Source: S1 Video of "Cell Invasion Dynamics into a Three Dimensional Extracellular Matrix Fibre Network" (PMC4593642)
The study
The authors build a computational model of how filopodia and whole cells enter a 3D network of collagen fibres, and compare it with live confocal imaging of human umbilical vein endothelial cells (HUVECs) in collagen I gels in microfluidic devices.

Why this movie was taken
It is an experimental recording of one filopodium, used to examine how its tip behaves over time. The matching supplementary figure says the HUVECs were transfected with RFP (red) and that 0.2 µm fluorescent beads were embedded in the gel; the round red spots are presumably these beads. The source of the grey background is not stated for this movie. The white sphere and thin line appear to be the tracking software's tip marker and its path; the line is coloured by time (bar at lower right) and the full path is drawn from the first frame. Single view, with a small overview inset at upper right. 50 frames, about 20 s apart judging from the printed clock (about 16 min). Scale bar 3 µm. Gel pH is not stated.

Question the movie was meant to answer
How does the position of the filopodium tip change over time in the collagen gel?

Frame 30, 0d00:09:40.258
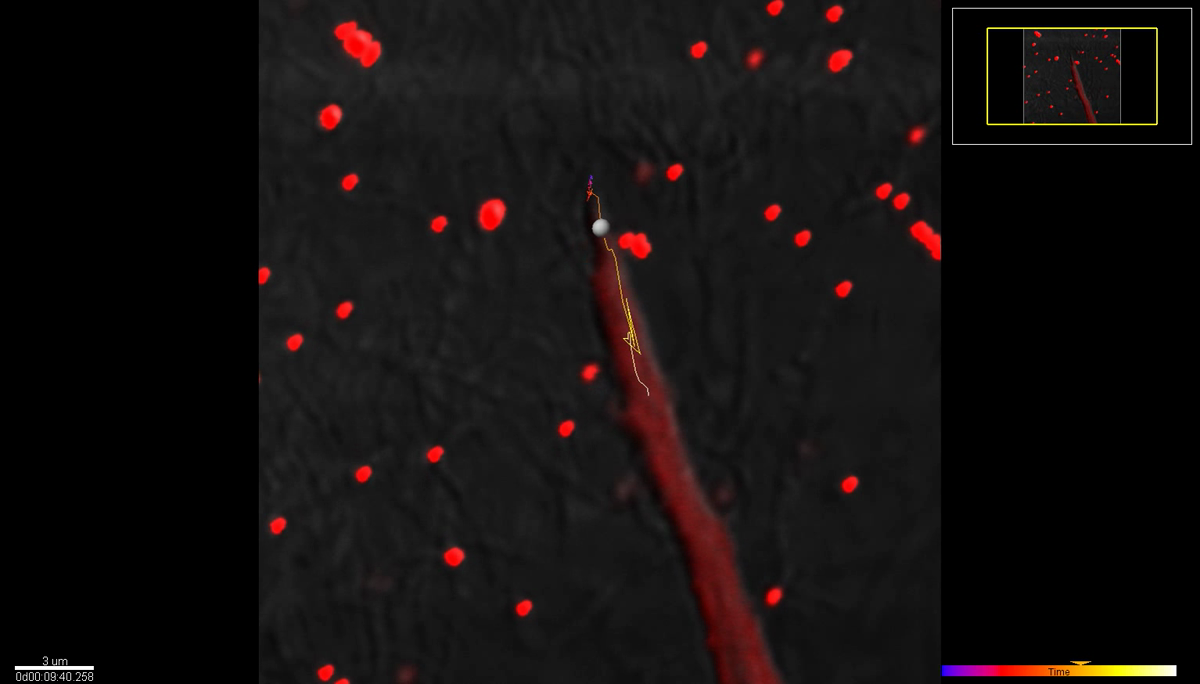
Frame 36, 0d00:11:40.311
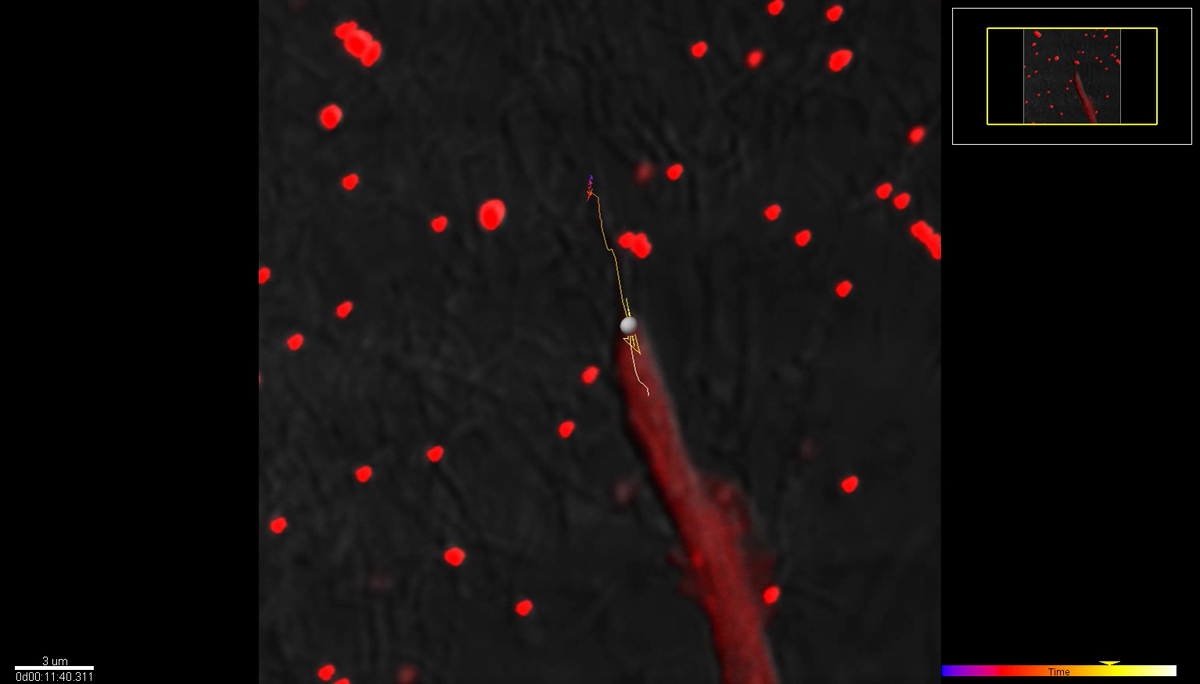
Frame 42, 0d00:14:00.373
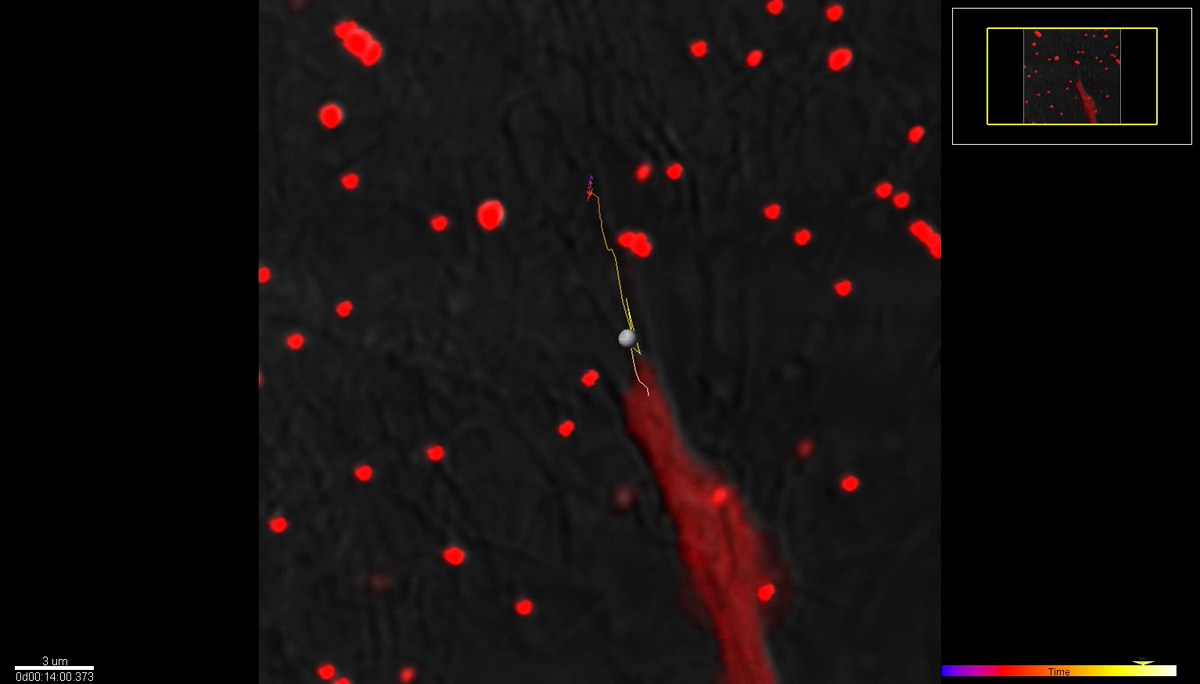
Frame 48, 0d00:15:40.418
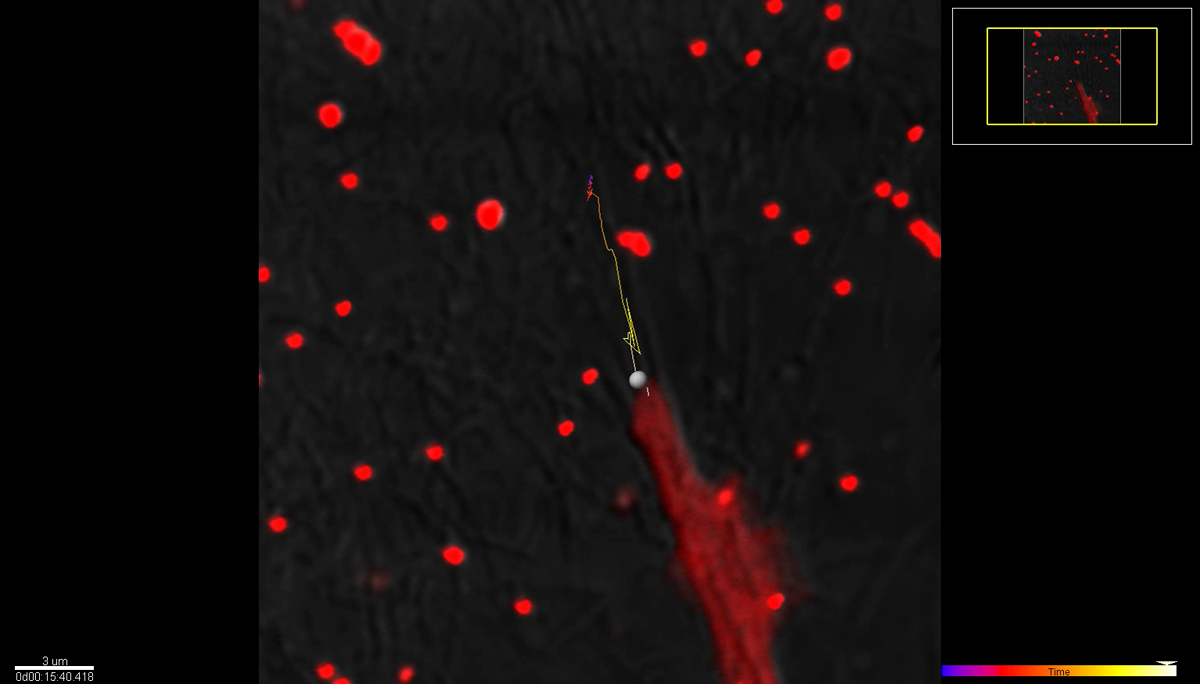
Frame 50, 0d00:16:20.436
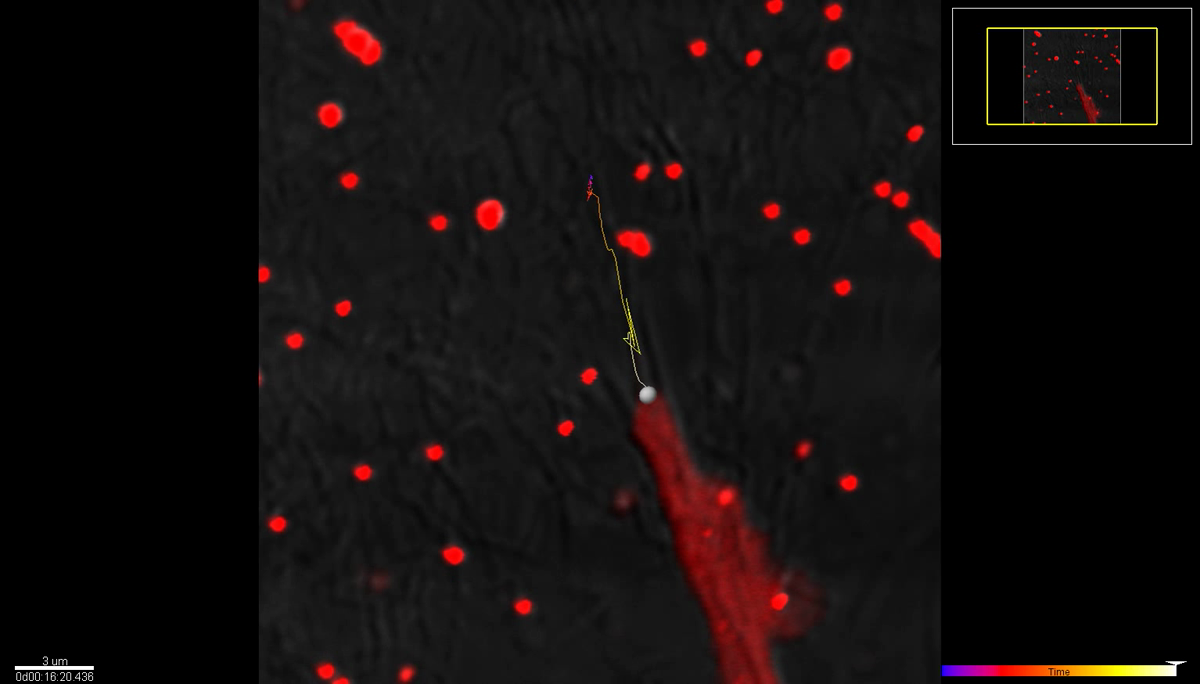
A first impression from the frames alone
A swelling spreads tipward from the cell body as the front collapses toward it, then stops. Seen: the flap appears next to the rear bead at frames 33-34. By frame 36, 40 s later on the clock, its forward limit lies nearly 4 µm closer to the tip, while the tip makes its fastest slip the other way. The forward limit then stays nearly fixed to the end. Established knowledge: in cultured neurons, growth-cone-like actin waves travel from the cell body toward the tip, and the growth cone often shrinks while a wave is on its way. Inference: an endothelial protrusion may show a similar competition, with a base-derived protrusive wave and a failing tip sharing a limited actin or membrane supply. Cytoplasm pushed back from the front is a simpler alternative, but the flap starts before the fastest slip.

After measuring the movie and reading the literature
Side ruffle appears after the tip starts retreating
In one protrusion of one blood-vessel cell, a sheet-like lobe spread along the side towards the tip by about 1 to 4 µm within a minute, but the tip was already retreating and the focus was shifting, so the movie does not show a base-to-tip wave that makes the tip collapse.

Three tests that the claim needs are missing or came out against it. There is no actin or volume marker and no z-stack; the repeat test gives 0 of 2 other retracting protrusions with a basal swelling before or during retraction; and the order is wrong. Everything below rests on one collapse in one protrusion.

A lobe does appear on the right flank. It is absent at 620 s and present at 660 s, and with a fixed threshold its forward limit goes from s = 14.4 to 10.7 µm by 700 s, then stays near 10-11 µm. The shaft just ahead does not widen. A fractional edge, however, already finds a second bulge near s = 12 at 660 s, so the advance may be only about 1 µm, with patches merging. Frame 34 merely repeats frame 33, and the 640 s point is missing.

The tip marker retreats about 2.2 µm between 480 and 620 s, before the lobe is seen, and the largest slip comes later, at 780 s (S1 Fig B). The lobe never reaches the tip, and an origin in the cell body is out of view. Side ruffles also occur from 40-60 s, when the tip hardly moves. Their bumps seem to drift baseward until 340 s, but the second edge measure supports this only patchily and a static bead lies in their path.

Focus is a real confound. Faint beads, two of them about 12 µm away, brighten from 660 s, and flank RFP follows them through the movie. This rules out using RFP to test a shared supply or cytoplasm driven back, and it weakens my own evidence that ruffles come and go.

The best reading, at about 65%, is an ordinary lamellipodial ruffle: thin, ragged, on both flanks, changing every 20 s. The neighbouring bead first shifts 0.24 µm towards shaft and tip while 28 of 33 other spots barely move. Against it, a bead beside the front moves too, and the flap bead's centroid later goes outward, so pulling is only inferred.

In S12 a blunt flare stands at the root after the filopodium is gone, mildly favouring tip failure first; S14 shows no such lobe.

The source paper displays the lobe in S1 Fig A without marking it, and the passages read do not discuss it. Basal ruffling of endothelial filopodia and travelling lateral ruffles are known; neuronal waves fit less well. What is left is one instance of timing.

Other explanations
1. Axial focus shift or gel movement brings an existing lobe into view: about 20% as main cause, near-certain contributor to brightness. For: faint beads brighten from 660 s and flank RFP follows them. Against: the shaft just ahead does not widen, lobe outline turns over every 20 s, and the beads go on brightening after the forward limit settles. The deciding test, a z-stack, is not available.
2. Base-to-tip growth-cone-like wave competing with the tip: about 5%. For: tipward spread of 3.7 µm in 40 s by the fixed threshold. Against: tip retreat comes first, spread is threshold-dependent, the lobe never reaches the tip, no earlier lobe is shown moving tipward; neuronal waves travel at 2-3 µm/min and merge with the growth cone. The needed test, repeated timing in many protrusions, gives 0 of 2 here.
3. Cytoplasm pushed back from the front, or a pressure bleb: about 5%. For: appears during retraction; late outward displacement of the bead centroid. Against: ragged sheets rather than domes, bead first drawn in; integrated RFP gains about 1,280 units at s 10-17 from 620 to 980 s while the rest of the view loses about 270, but focus and beads make that balance unreliable.
4. Coupling in reverse order, front retraction permitting a basal ruffle: compatible with the best reading, not tested. A blunt root flare after retraction in S12 is weakly in favour.

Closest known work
PMC8910162 (opened in passages), nearest: HUVECs in 3D microscaffolds, where Arp2/3-dependent membrane ruffling at the base of filopodia, already described in its cited literature, gives dactylopodia-like protrusions. Same cell type and ruffling at a protrusion base; differs in scaffold, and the passages do not time it to a retracting tip.
PMC7374753 (opened in passages): ruffles resembling cyclic actin waves run along elongated cells on fibres at 6.58 µm/min and extend laterally to engage neighbouring fibres; later sheets pull them inward. Differs in cell type and substrate and is not timed to tip retraction.
PMC5741660 (opened in passages): neuronal actin waves at 2-3 µm/min; the growth cone retracts 15-20 µm towards the wave and merges. Differs: here retreat comes first and there is no merging.
Seen only as search openings: PMC4805541, PMC5372798, PMC3914813, PMC4179493.
Left as new: only the timing of one basal ruffle about two to three minutes after a tip in collagen began to retreat, n = 1.

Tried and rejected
Total RFP as a mass balance: rejected, shaft brightness falls and recovers with out-of-focus beads. Fixed-threshold flank occupancy before about 400 s: rejected, the whole shaft is wider and brighter then; same-frame edge bumps and inspection used instead, with only patchy agreement from the fractional edge. Grey-channel change as an independent flap signal: flank change rises at 680-740 s, but quiet-region flicker is as large, so the flap has no independent confirmation outside red. First flank script failed on missing values. Bright spots in the shaft at 660-700 s seem to step tipward, which would favour tipward transport, but their identity is ambiguous at 20 s sampling. Bleaching as the sole cause of the brightness change: rejected, brightness recovers. Not run, no calls left: lobe measurement in S13 and S14.

